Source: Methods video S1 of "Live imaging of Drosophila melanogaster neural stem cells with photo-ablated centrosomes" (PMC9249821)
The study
A protocol for gently flattening cultured brain explants from third-instar Drosophila larvae, destroying one centrosome of a metaphase neural stem cell (NSC) with a two-photon laser, filming the division, and measuring the two daughter cells, the NSC and the ganglion mother cell (GMC).

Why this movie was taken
It compares a control NSC (left) with an NSC whose basal centrosome was targeted by the laser (right). Three GFP markers share one channel, shown in grey: GFP-Aurora A (centrosomes), H2A-GFP (histone, so chromosomes and nuclei) and PH-PLCδ-GFP (plasma membrane). The larvae also carry RFP-tubulin, not shown here. Neighbouring brain cells carry the markers too. The caption says the first and second images are before and after ablation, preceding the acquisition. Stacks of ten 1 µm steps were taken every 30 s; how they are displayed is not stated. The printed clock is min:s, from -02:00 to 05:00; the left panel is black in the last frame. Each panel has its own 10 µm scale bar.

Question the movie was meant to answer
How does an NSC divide with and without its basal centrosome, and how do the sizes of the two daughters compare?

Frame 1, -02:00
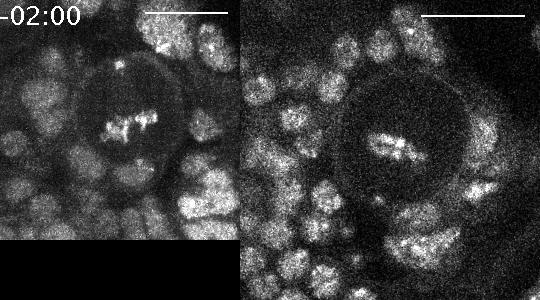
Each panel centres on a larval neural stem cell, which divides asymmetrically to renew itself and bud off a small ganglion mother cell (GMC) basally. From other work, apical polarity proteins orient the spindle, while polarity cues and the spindle together bias cortical myosin and furrow position, so the apical daughter keeps most of the volume. Each centrosome, enriched in Aurora A, nucleates microtubules for one spindle pole. Destroying the basal one tests whether unequal microtubule arrays help set daughter size, although fly spindles can also assemble microtubules around chromatin.

Both cells are in metaphase or close to it: H2A marks condensed chromosomes gathered in a band across each cell, with no separate sister sets. The control plate is ragged, with chromosome arms projecting from it. PH-PLCδ faintly outlines rounded cells about 12–13 µm across, much larger than the interphase nuclei around them, some of which probably belong to their progeny.

The control has a strong Aurora A focus near one pole, probably apical; a weaker spot opposite, against a neighbour's nucleus, may be its partner. The other cell shows one focus near the cortex, roughly on the spindle axis, probably the basal target. Its partner is not evident, perhaps lying outside the displayed plane. By the caption, this is before ablation.

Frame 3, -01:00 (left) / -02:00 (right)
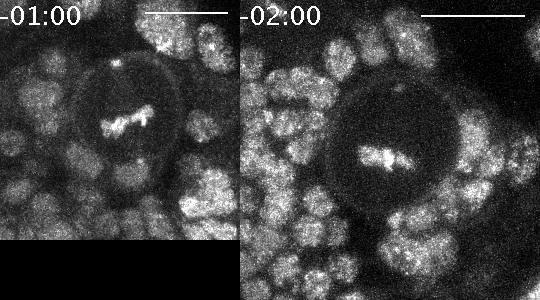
The targeted NSC has lost its basal Aurora A focus but still holds its chromosomes in one metaphase plate. The focus is missing right after the laser step and has not returned as timed filming begins, which fits destruction of the centrosome, though bleaching of GFP alone could look similar. A faint focus now appears at the opposite cortex, probably the surviving apical centrosome. It was likely out of view before, since the image changed when acquisition started.

The intact plate suggests that kinetochores are still pulled from both sides. Microtubules already in the basal half-spindle, or new ones made around chromatin, could do this without a centrosome, but tubulin is not shown.

The control NSC also stays in metaphase: its plate tightens as projecting chromosome arms draw in. Its strong apical focus and the weaker opposite spot persist on either side, supporting the weaker one as the basal centrosome. Neither cell has begun separating sister chromatids.

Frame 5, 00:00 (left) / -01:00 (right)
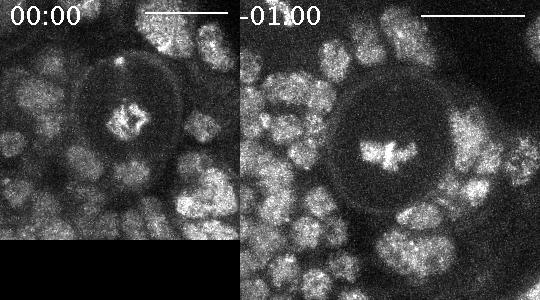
The control NSC is entering anaphase: its sister chromatids have begun to part. Its chromosomes were still one bar half a minute ago, and H2A now shows a broader cluster, about twice as thick along the spindle axis, opening around a dark centre with material still bridging the sides. A tilted plate seen end-on could look similar, but the sudden change fits the abrupt, near-synchronous loss of cohesion. In other work, the anaphase-promoting complex triggers this by freeing separase to cut cohesin. The clock's zero probably marks this moment.

The apical Aurora A focus persists. The weak basal spot also remains against the neighbour's nucleus, about 1 µm from its earlier place and on the line from the apical focus through the chromosomes. It has shifted to stay on the spindle axis, which supports its being the basal centrosome. PH-PLCδ still outlines a round cell with no furrow.

The targeted NSC remains in metaphase. Chromosomes near the middle of its plate jut to either side and shift between frames, suggesting that kinetochore forces still act on them. Its faint apical focus has nearly disappeared, probably by drifting out of focus, and no basal focus has returned.

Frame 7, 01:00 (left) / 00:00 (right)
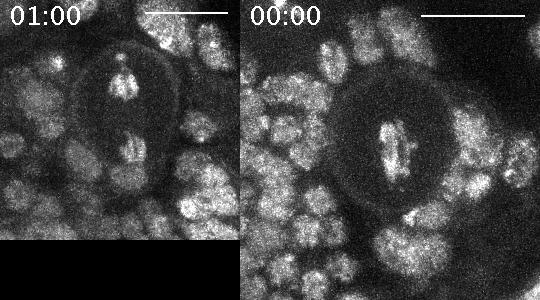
The control NSC is pulling its separated sister chromatids toward the poles and is in mid to late anaphase. H2A first shows two sister sets with trailing arms and a thin strand between them, then compact sets about 8 µm apart, up from about 5 µm half a minute earlier. The apical set now lies only about 3.5 µm from the Aurora A focus, roughly half the former plate-to-focus distance. The focus has barely moved, so shortening kinetochore fibres (anaphase A) probably drive much of this. The weak basal spot stays on the spindle axis until the arriving chromatin covers it. PH-PLCδ shows the apical cortex starting to bulge out beyond the centrosome, without a clear furrow. In other work, such apical expansion follows clearing of myosin from the apical cortex at anaphase onset (PMC5680339).

The targeted NSC has probably entered anaphase too: its compact plate became two parallel chromatin columns stretched along the former spindle axis, like the control's early stretched arms. A rotated spindle separating sisters sideways is the alternative. The apical focus flickered back just beforehand, supporting drift out of focus. Losing the basal centrosome has not prevented anaphase onset.

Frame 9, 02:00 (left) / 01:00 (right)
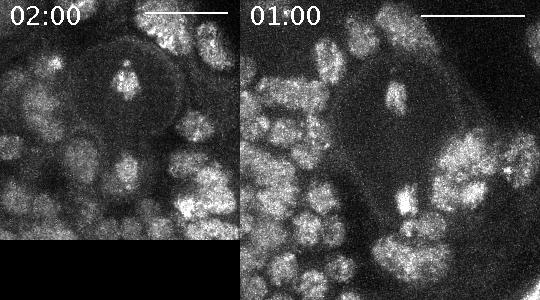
The targeted NSC has segregated its sister chromatids along the former spindle axis, which supports anaphase over a rotated spindle. Its two chromatin columns became compact sets about 7 µm apart within 30 s and about 10 µm apart after a minute. The control was at about 5 and 8 µm at those clock times, but the targeted cell was already further into anaphase at its own zero, so speed is the fairer comparison: both cells gained roughly 3 µm in 30 s. Both half-spindles therefore pull effectively, although no basal Aurora A focus has returned. Kinetochore fibres already built, or microtubules made around chromatin, probably suffice. The cell also lengthens, and its PH-PLCδ outline turns pear-shaped: broad apically, tapering around the basal chromatin as neighbouring nuclei shift inward along one flank. Basally biased cortical contraction probably causes this taper, so that cue seems to survive ablation, though myosin is not shown.

The control is already furrowing: its outline narrows from about 8 to 6 µm below the rounding apical part. Segregation slows, reaching about 10.5 µm. The apical set stays nearly still while the basal set travels about 2.5 µm outward, suggesting spindle elongation (anaphase B) with basal cell extension. The apical Aurora A focus begins to move inward toward its chromatin, as the cortex beyond it keeps bulging out.

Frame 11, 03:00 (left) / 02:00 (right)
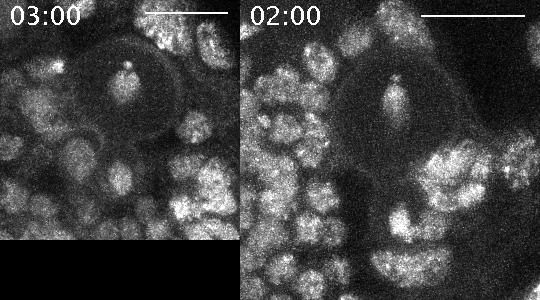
The targeted NSC is now in cytokinesis, and its furrow is cutting off a small basal daughter although no basal Aurora A focus has returned. The smooth basal taper has become a shoulder, and neighbouring nuclei press inward opposite it, leaving a neck roughly 5 µm wide beneath an apical part about 12–13 µm across. Actomyosin, positioned by the spindle midzone and basal cortical cues, is probably constricting here. Sister chromatin separation grows from about 10 to 11–12 µm, mainly as the basal set moves outward. The apical Aurora A focus reappears beside the apical set, supporting survival of that centrosome. The small bump by the basal set was already there against a neighbour's nucleus, so it is weak evidence for a regrown centrosome.

The control NSC is in telophase. Its sets have nearly stopped separating, at about 11–12 µm, and the apical one becomes rounder and broader, suggesting that chromatin is decondensing as its nucleus re-forms. PH-PLCδ shows the neck narrowing from about 6 to 4 µm, rounding off the apical daughter above the small basal one, though complete closure is not resolved.

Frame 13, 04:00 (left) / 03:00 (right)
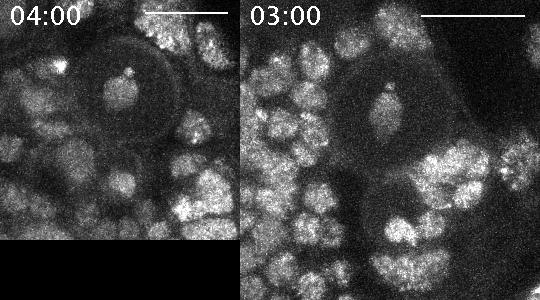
The targeted NSC has nearly finished partitioning into two unequal daughters despite losing its basal centrosome. Its neck keeps narrowing, and PH-PLCδ now forms a faint line between the daughters, consistent with a nearly or fully closed furrow, although abscission cannot be resolved. The renewed NSC is about 12 µm across and the rounded GMC about 6–7 µm, so strong size asymmetry survives without the basal centrosome. Apical–basal polarity and the remaining spindle cues probably suffice, but one plane cannot exclude a modest volume change.

Sister chromatin stays about 11 µm apart, so segregation has ended. H2A in the apical set grows broader and dimmer, probably because chromatin is decondensing as the nucleus reassembles. The apical Aurora A focus moves about 1 µm basally with it, suggesting that centrosome and nucleus remain coupled.

The control's apical nucleus also swells, from about 3.3 to 4 µm, and drifts inward with its centrosome. Its basal nucleus stays smaller, as expected for the GMC. Nuclear re-formation therefore follows a similar course in both cells.

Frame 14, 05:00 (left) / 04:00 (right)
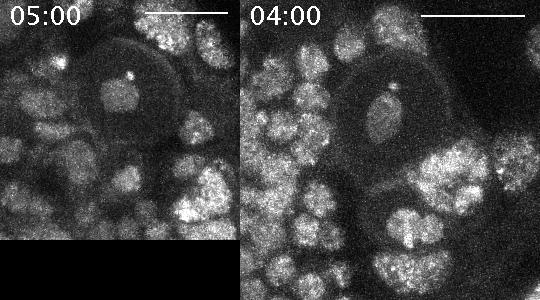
Both daughters of the targeted NSC now have expanding, interphase-like nuclei, as expected late in telophase. In the GMC, the compact bright H2A mass swells within a minute into a rounded, dimmer nucleus about 3.2 µm across, while the NSC nucleus lengthens to nearly 5 µm with a smoother edge. In other fly NSCs, the nuclear envelope persists through mitosis and reseals around the daughter nuclei about 200 s after anaphase onset, before nuclear growth (PMC8491657). Decondensation and renewed import at about this age fit that timing, although no envelope marker is shown.

A bright rod crosses the GMC nucleus and juts basally. Its basal part lies where a bright body has sat against a neighbour's nucleus since before the GMC chromatin arrived, so it probably belongs to the neighbour. The part across the nucleus could be overlap or a chromosome arm slow to decondense. This history and the rod shape argue against a returned Aurora A focus.

PH-PLCδ marks the boundary between daughters more continuously, and the NSC rounds up to about 11–12 µm above a GMC of about 6 µm. The size asymmetry therefore holds without the basal centrosome.

The control follows the same course: its NSC nucleus reaches about 4.6 µm, its GMC nucleus stays smaller, and the apical centrosome remains beside the larger nucleus.

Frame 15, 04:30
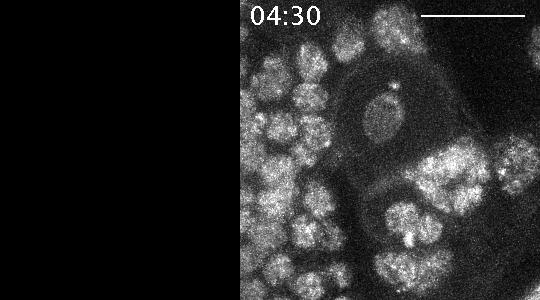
The targeted division ends with two unequal daughters whose nuclei are still changing. Over 30 s, the NSC nucleus widens from about 3.2 to 3.7 µm while its length stays near 5 µm, probably as its chromatin continues to decondense and the nucleus fills by import. The GMC nucleus keeps its diameter of about 3.2 µm and moves about 0.7 µm toward the NSC. As it draws away, the bright H2A line across it is gone and only a basal knob remains, in the place the bright body beside the neighbour's nucleus has occupied throughout. The knob therefore probably lies outside the GMC nucleus.

The apical Aurora A focus stays beside the NSC nucleus and no clear basal focus has returned. PH-PLCδ still marks the boundary between an NSC of about 11–12 µm and a GMC of about 6 µm, so the asymmetry is stable.

The control recording has ended. Together, the two cells suggest that once a metaphase spindle exists, the basal centrosome is not needed for segregation, basal furrowing or strong size asymmetry. One pair of cells without measured volumes cannot exclude a subtler effect on daughter size.

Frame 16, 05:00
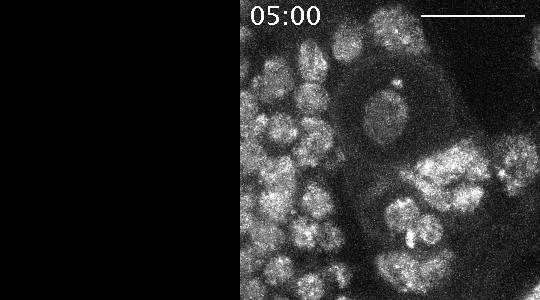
The self-renewed NSC is still enlarging its nucleus, while the GMC nucleus hardly grows. Over 30 s the NSC nucleus goes from about 3.7 by 5.0 to 4.1 by 5.1 µm, with dim, even H2A, which fits import through a resealed envelope spreading decondensing chromatin through a larger volume. The GMC nucleus stays near 3.2–3.4 µm and brighter. In other fly NSCs, the GMC nucleus likewise keeps its size after the envelope reseals, while the NSC nucleus grows from a much larger reserve of nuclear and ER membrane that the narrowing furrow keeps from the GMC (PMC8491657). The same limit probably acts here, although membranes inside the cells are not shown and a single plane could miss some expansion.

The apical Aurora A focus shifts about 0.4 µm, mostly apically, keeping close to the nuclear edge, so the centrosome probably remains coupled to the nucleus. No clear basal focus has returned.

The bright H2A rod, undimmed, is now distinct from the GMC nucleus and lies against the neighbouring nucleus, so it probably belongs to that cell. PH-PLCδ still faintly marks the boundary between the unequal daughters, so their asymmetry holds to the end.

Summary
A larval neural stem cell (NSC) pairs its spindle with apical–basal polarity so that one division renews a large NSC and buds off a small ganglion mother cell (GMC). At -02:00 both cells held H2A-marked metaphase plates. The targeted cell then lost its basal Aurora A focus, yet its plate stayed intact. The control entered anaphase around 00:00 and the targeted cell around or just before its own 00:00. Sister chromatin separated at roughly 3 µm per 30 s in both and ended about 11–12 µm apart, so both half-spindles worked. Kinetochore fibres already built, or microtubules made around chromatin, probably sufficed, but tubulin is not shown. The targeted cell tapered basally by 01:00, formed a neck of about 5 µm at 02:00 and had nearly divided by 03:00, probably through basally biased actomyosin contraction. The control's neck was about 6 µm at 02:00 and 4 µm at 03:00. By about 03:00 the targeted NSC's chromatin was decondensing, and by 04:00 both daughters had rounded nuclei. The control NSC followed a similar course. The targeted NSC nucleus was still enlarging at 05:00, with the surviving Aurora A focus beside it, while the GMC nucleus kept its size.

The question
The movie answers partly. Both NSCs segregated their chromosomes and divided unequally on a similar schedule, so the basal centrosome seems dispensable once a metaphase spindle exists. The focus is missing from the targeted cell in the image after ablation and through its own -02:00 to -01:00 frames. Its 02:00 frame shows the basal furrow, and 04:00–05:00 an NSC of about 11–12 µm above a GMC of about 6 µm. The control at 03:00–05:00 has an NSC of about 12 µm and a smaller basal daughter, roughly 5 by 7 µm, whose outline is too faint to measure well. A modest change in daughter size therefore remains possible. There is one cell per condition, no measured volumes, and bleaching could mimic loss of the focus.

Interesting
1. The control's apical centrosome leaves the cortex. Its Aurora A focus lies within about 1 µm of the apical membrane at 00:00 but about 4 µm below it by 05:00. The cortex bulges outward by almost 2 µm, mostly by 02:00, and the focus moves inward about as far, mostly after 01:00. Apical expansion is known to follow myosin clearing (PMC5680339); weaker astral anchoring could explain the inward part. I am fairly confident of the separation, less of its cause. Imaging tubulin and myosin in 3D, with astral microtubules cut, would test it.

2. The daughter nuclei diverge early. In the targeted cell, apical chromatin is already dimmer and broader at 03:00, and its nucleus keeps growing while the GMC's stays near 3.2–3.4 µm from 04:00. In normal NSCs, supply of nuclear and ER membrane, rather than cell volume, sets this difference (PMC8491657). ER gathers at NSC centrosomes and its partitioning needs astral microtubules (PMC4554919), so losing one centrosome might alter what the GMC inherits. Confidence is moderate in the divergence and low in such an effect; an ER marker and 3D nuclear volumes in ablated and control cells would test it.

3. Neighbouring nuclei move into the cleft beside the targeted cell's furrow by 02:00. They may passively fill space or push on the furrow. The movement is clear, its role speculative; labelling neighbour membranes, or ablating a neighbour, would help.

